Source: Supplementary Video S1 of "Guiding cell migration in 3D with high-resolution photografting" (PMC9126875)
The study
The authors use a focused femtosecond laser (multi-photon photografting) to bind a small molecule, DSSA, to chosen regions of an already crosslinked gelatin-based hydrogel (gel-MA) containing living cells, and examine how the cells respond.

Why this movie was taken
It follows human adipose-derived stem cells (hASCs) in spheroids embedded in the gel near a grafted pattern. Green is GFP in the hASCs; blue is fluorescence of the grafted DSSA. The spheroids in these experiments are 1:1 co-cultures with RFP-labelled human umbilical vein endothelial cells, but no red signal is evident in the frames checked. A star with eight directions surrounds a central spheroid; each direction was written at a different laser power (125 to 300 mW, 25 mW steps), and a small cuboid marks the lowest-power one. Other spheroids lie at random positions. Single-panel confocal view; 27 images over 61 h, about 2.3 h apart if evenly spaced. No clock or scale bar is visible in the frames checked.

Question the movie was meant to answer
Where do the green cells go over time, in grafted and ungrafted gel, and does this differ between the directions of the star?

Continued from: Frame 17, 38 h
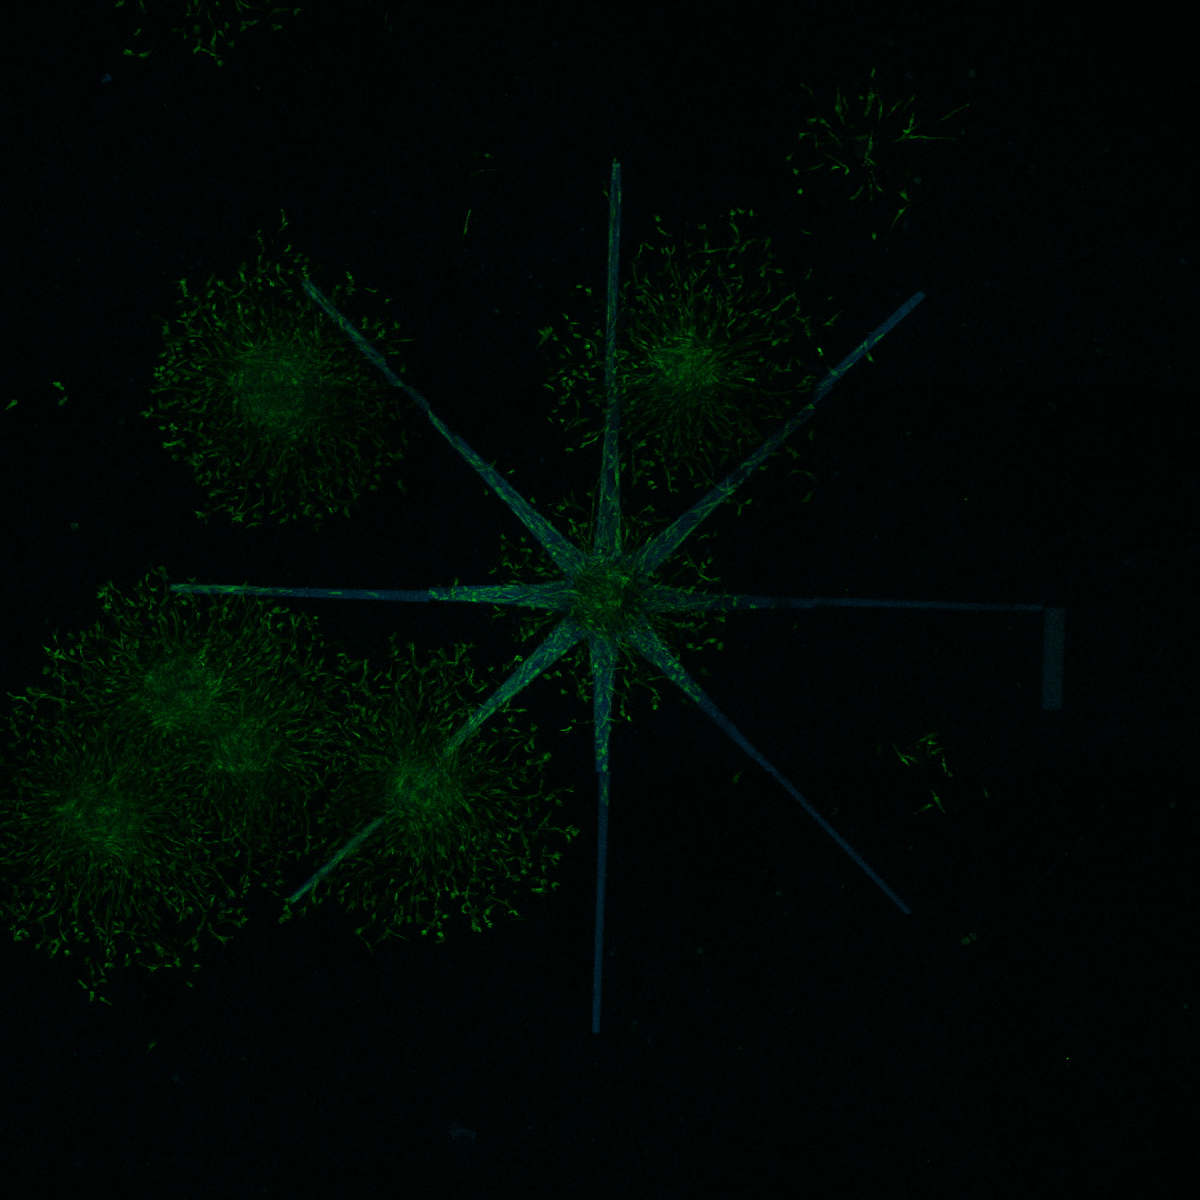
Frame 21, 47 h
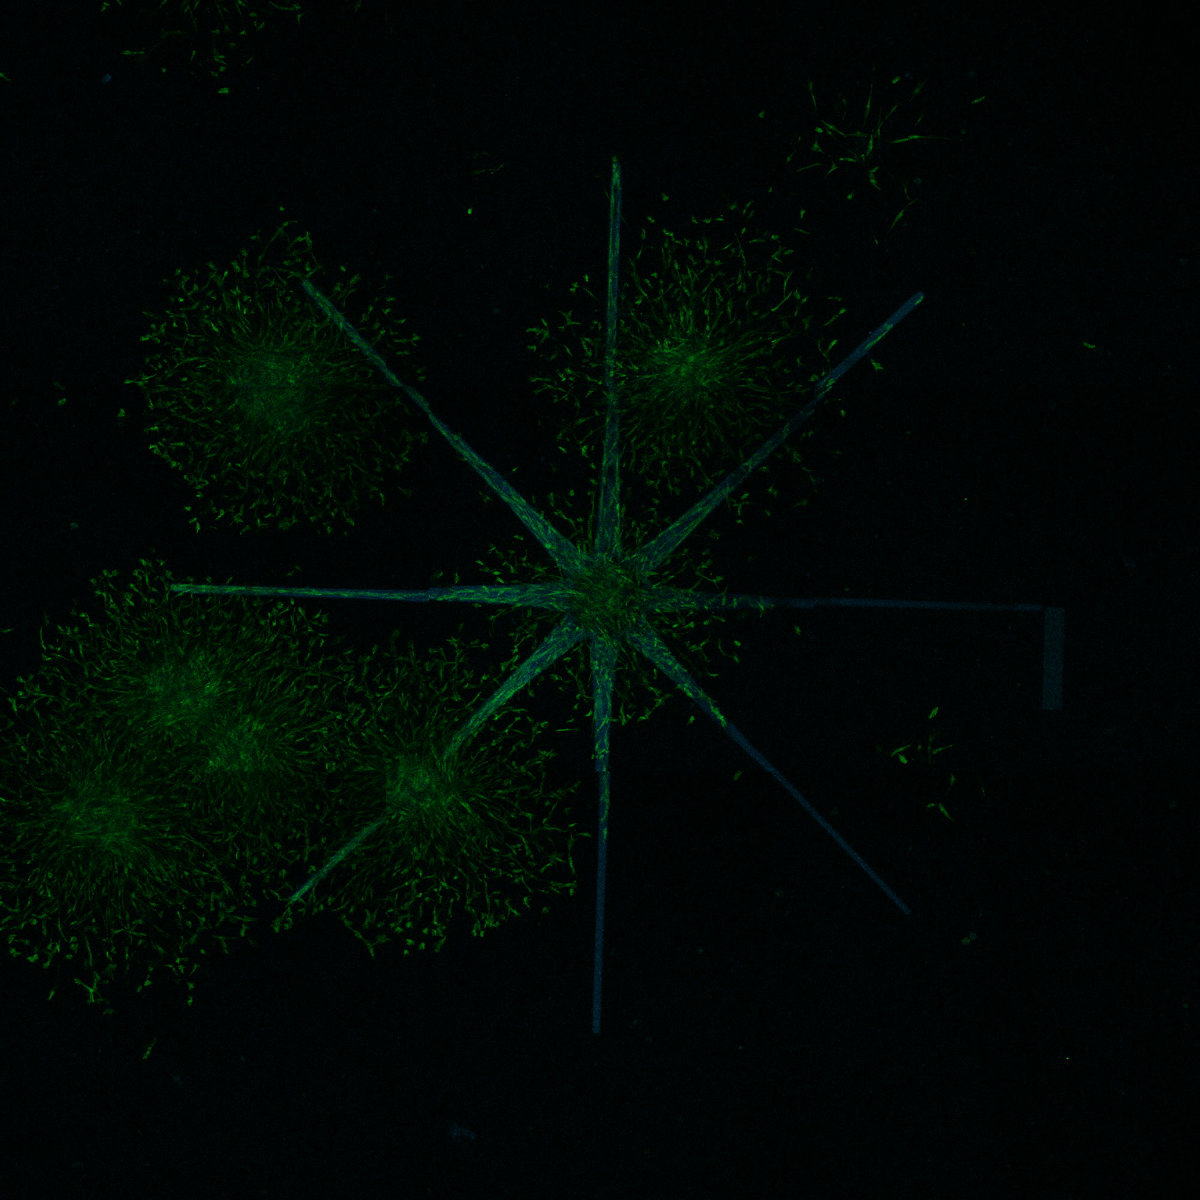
The stem cells now form a continuous column along the arm grazed by the large spheroid group: the inward file and the central stream met just outside the step at about 40 to 45 h, with elongated cells bridging it. The grafted track has thus been colonised along its whole length from two sources, and neither the weak line nor the step kept them apart. On the arm opposite the one beside the upper spheroid, a few elongated cells have pushed farther into the narrow segment while most stay packed behind them. The packing is real, but the visible step there is partly a tile join, so the taper or slow leading cells could explain it as well as a gap in grafting.

Next to the lowest-power arm, the front has resumed and advances steadily along a smooth taper to about 40% of the arm's length. On the lowest-power arm itself, the front gained a little and then stopped at slightly over a third of its length, and cells in ungrafted gel nearby now reach almost as far; the weakest grafting gives little clear advantage.

Ungrafted fringes widen only slightly and radially. Crowding may add pressure within the streams, but recruitment and division remain inseparable.

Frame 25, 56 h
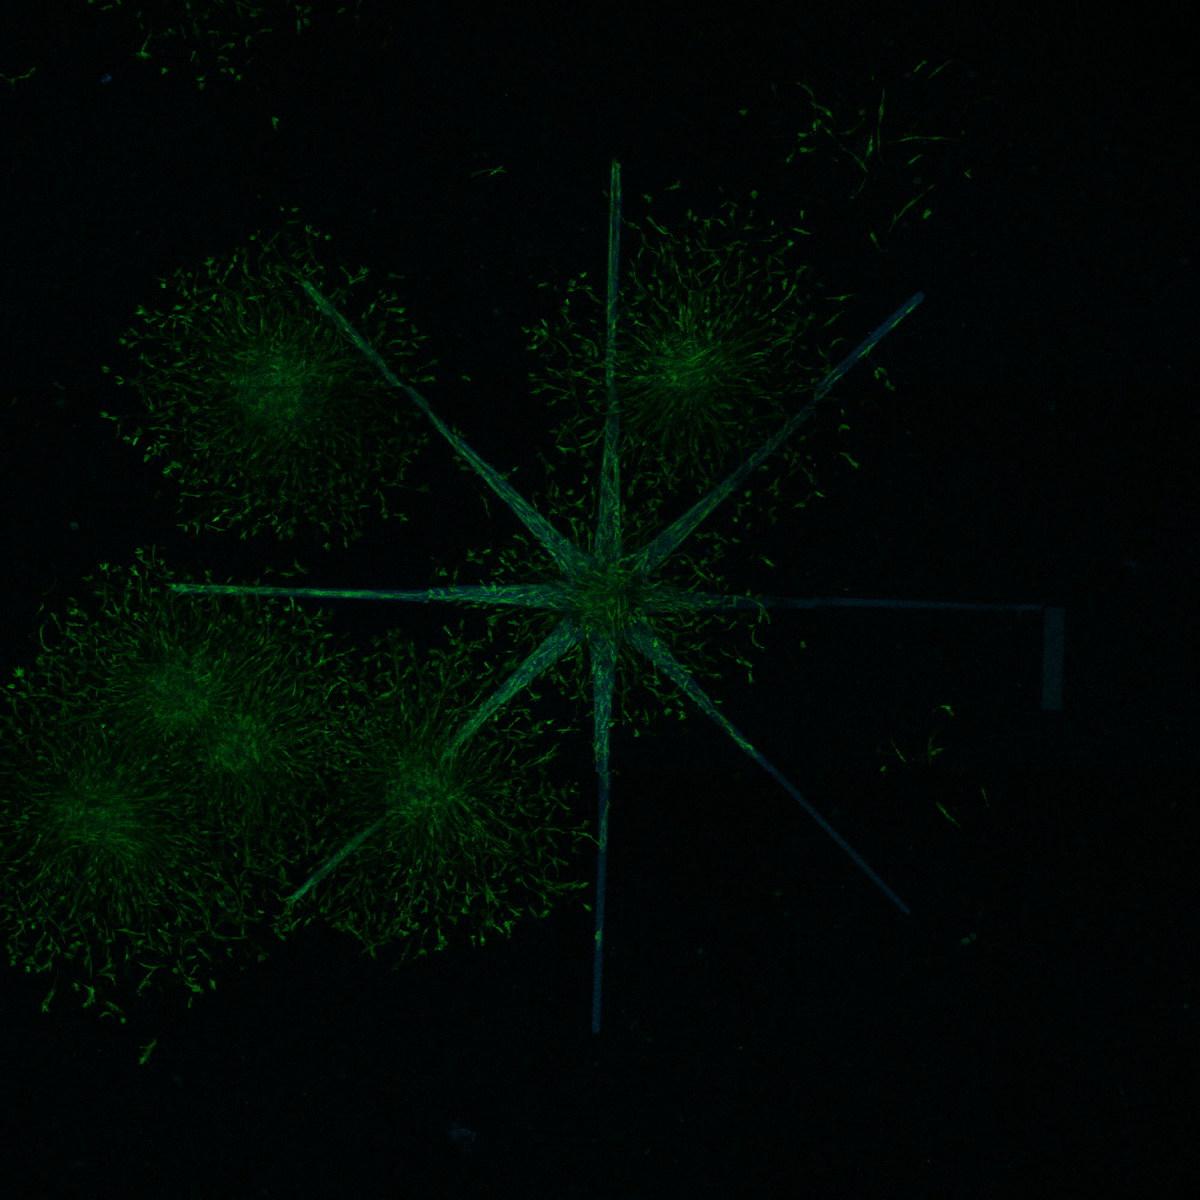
The stem cells now show that grafted gel speeds a single cell, not just a crowded stream. On the arm opposite the one beside the upper spheroid, one leading cell, apparently drawn from the central stream, advances outward along the narrow segment by nearly a quarter of the arm's length in 9 h, well ahead of the few behind it, and covers several times the distance gained by the ungrafted fringes. With no stream packed directly behind it and no visible leader ahead, neither crowding pressure nor a path opened by others is needed. Easier passage or better grip in the DSSA-modified mesh is the likelier cause, so I now give less weight to pressure. Fringe cells from the spheroid crossed by the neighbouring arm have begun to touch this segment behind the leader, so later cells on it need not all come from the centre.

Beside the lowest-power arm, the front advances at an even pace to about half the arm's length, without a pause at any narrowing. On the arm grazed by the large group, the already continuous column only becomes denser. The lowest-power arm still gives little advantage over the neighbouring ungrafted gel, where cells keep spreading slowly and radially.

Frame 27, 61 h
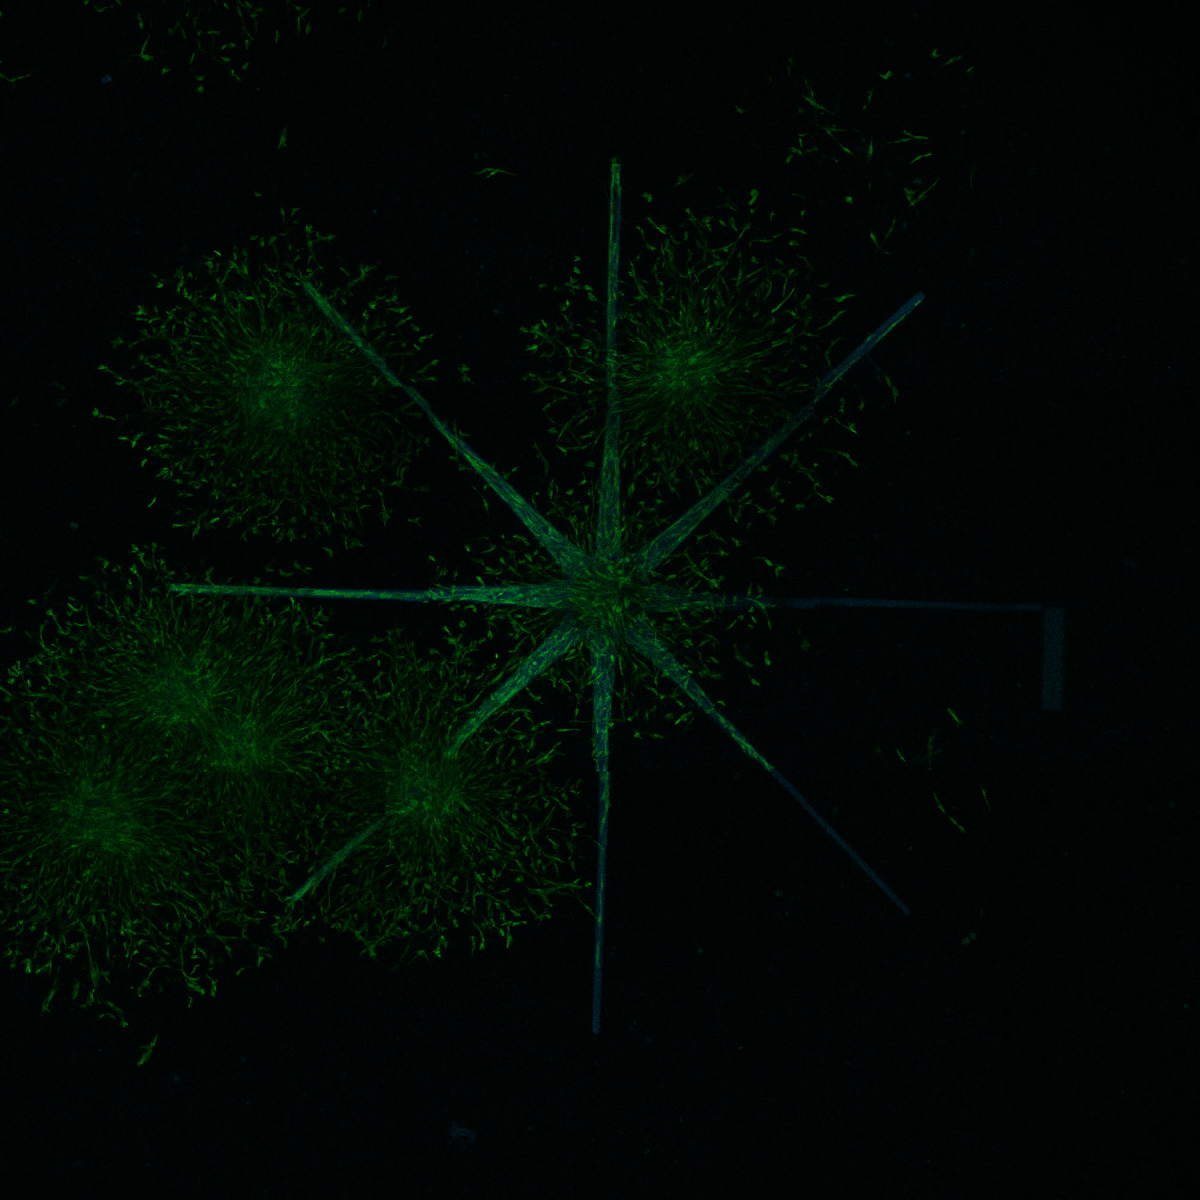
The stem cells keep the same two behaviours to the end: confined, axis-aligned migration in grafted gel and slow radial invasion elsewhere. Beside the lowest-power arm, the front edges onward to a little over half the arm's length, with cells still crowded behind it. On the arm opposite the one beside the upper spheroid, the lone leader is still foremost, now a long thin cell at about 85% of the arm's length, and more elongated cells line the narrow segment behind it. Cells from the fringe of the spheroid crossed by the neighbouring arm touch this segment at two places, so some of the followers may have entered from the side.

Cells remain perched at the tips of the two arms flanking the upper spheroid, which they had reached earlier, and do not stream past them, consistent with easy passage ending at the graft boundary. The lowest-power arm is occupied only over its inner third or so, about as far as the cells in the gaps beside it. The movie therefore supports guidance with a weak-dose limit, but not a firm ranking of the stronger powers, and leaves softening, swelling or better adhesion unresolved.

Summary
The hASCs invade gel-MA as elongated single cells, presumably by gripping gelatin through integrins and cutting or squeezing through the crosslinked mesh. At 0 h the large spheroids already carry radial fringes, while the compact central spheroid has barely begun. By 9 h cells on several grafted arms lie along the arm and lead their neighbours in the gaps, and cells from the spheroid crossed by an arm have lined its outer segment to the tip. By 28 h dense aligned streams fill the inner parts of several arms. Spheroids touching other arms feed cells in both directions, which argues for a local property of grafted gel over a diffusing attractant.

On the arm grazed by the large group, the central stream waits at a thin break in the DSSA until about 30 h, then meets the inward file at about 40 to 45 h. From 47 to 61 h one cell runs ahead along the arm opposite the upper one, gaining about 30% of the arm's length while ungrafted fringes gain less than a tenth. Fringes keep widening radially, and the central spheroid's gaps also fill. The lowest-power arm stays empty beyond roughly its inner third. DSSA probably eases passage or improves grip; softening, swelling and adhesion remain unseparated.

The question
In ungrafted gel the stem cells spread slowly on all sides: a free fringe gains about a quarter of an arm's length in 61 h. In grafted gel they align, stay largely within the arms and travel farther, leading cells covering a similar distance in 9 to 17 h. The movie shows this clearly, from 9 h onward and best at 28, 47 and 61 h.

The directions do differ, but this is answered only partly. At 47 and 61 h the lowest-power arm gives little advantage over nearby ungrafted gel. The next arm toward the spheroid-crossed one advances steadily from 40 h to a little over half its length, and the following arm carries a cell to about 85%. The outer arms also widen broadly in that order around the star, so power probably rises that way. If so, inner filling does not keep rising: it is greatest on the middle arms and lower on the two widest ones. It follows how bright the DSSA was near the centre more closely than arm width. The powers are unlabelled, neighbouring spheroids feed several arms, brightness may be uneven, and there is only one star.

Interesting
1. The hASCs stop for about 10 h at one thin dark line across a grafted arm, turn along it, and then cross (about 19 to 30 h). A short ungrafted gap between separately written blocks probably removes their guide. I am confident of the delay and the turning, less of the cause, because some other steps in the arms are joins between image tiles. Deliberate gaps of graded width, imaged within one field, would test it.

2. The grafted arms capture cells that arrive from the side, and these spread both ways. Some cells still cross the arms, and a few leave a tip after a pause, perhaps also passing above or below. Easier entry than exit would suggest a stiffness or adhesion boundary; I am moderately sure of capture. Three-dimensional tracking of entry and exit, local stiffness mapping, and integrin or protease inhibition would test it.

3. The small cluster near the upper right loses its core and becomes scattered cells, mostly by 28 h and fully by 61 h, whereas large spheroids keep dense centres. A small cell reserve may simply run out, or large cores may proliferate or hold together better. The dispersal is clear, its cause uncertain. Size-graded spheroids with nuclear tracking and a division marker would tell.

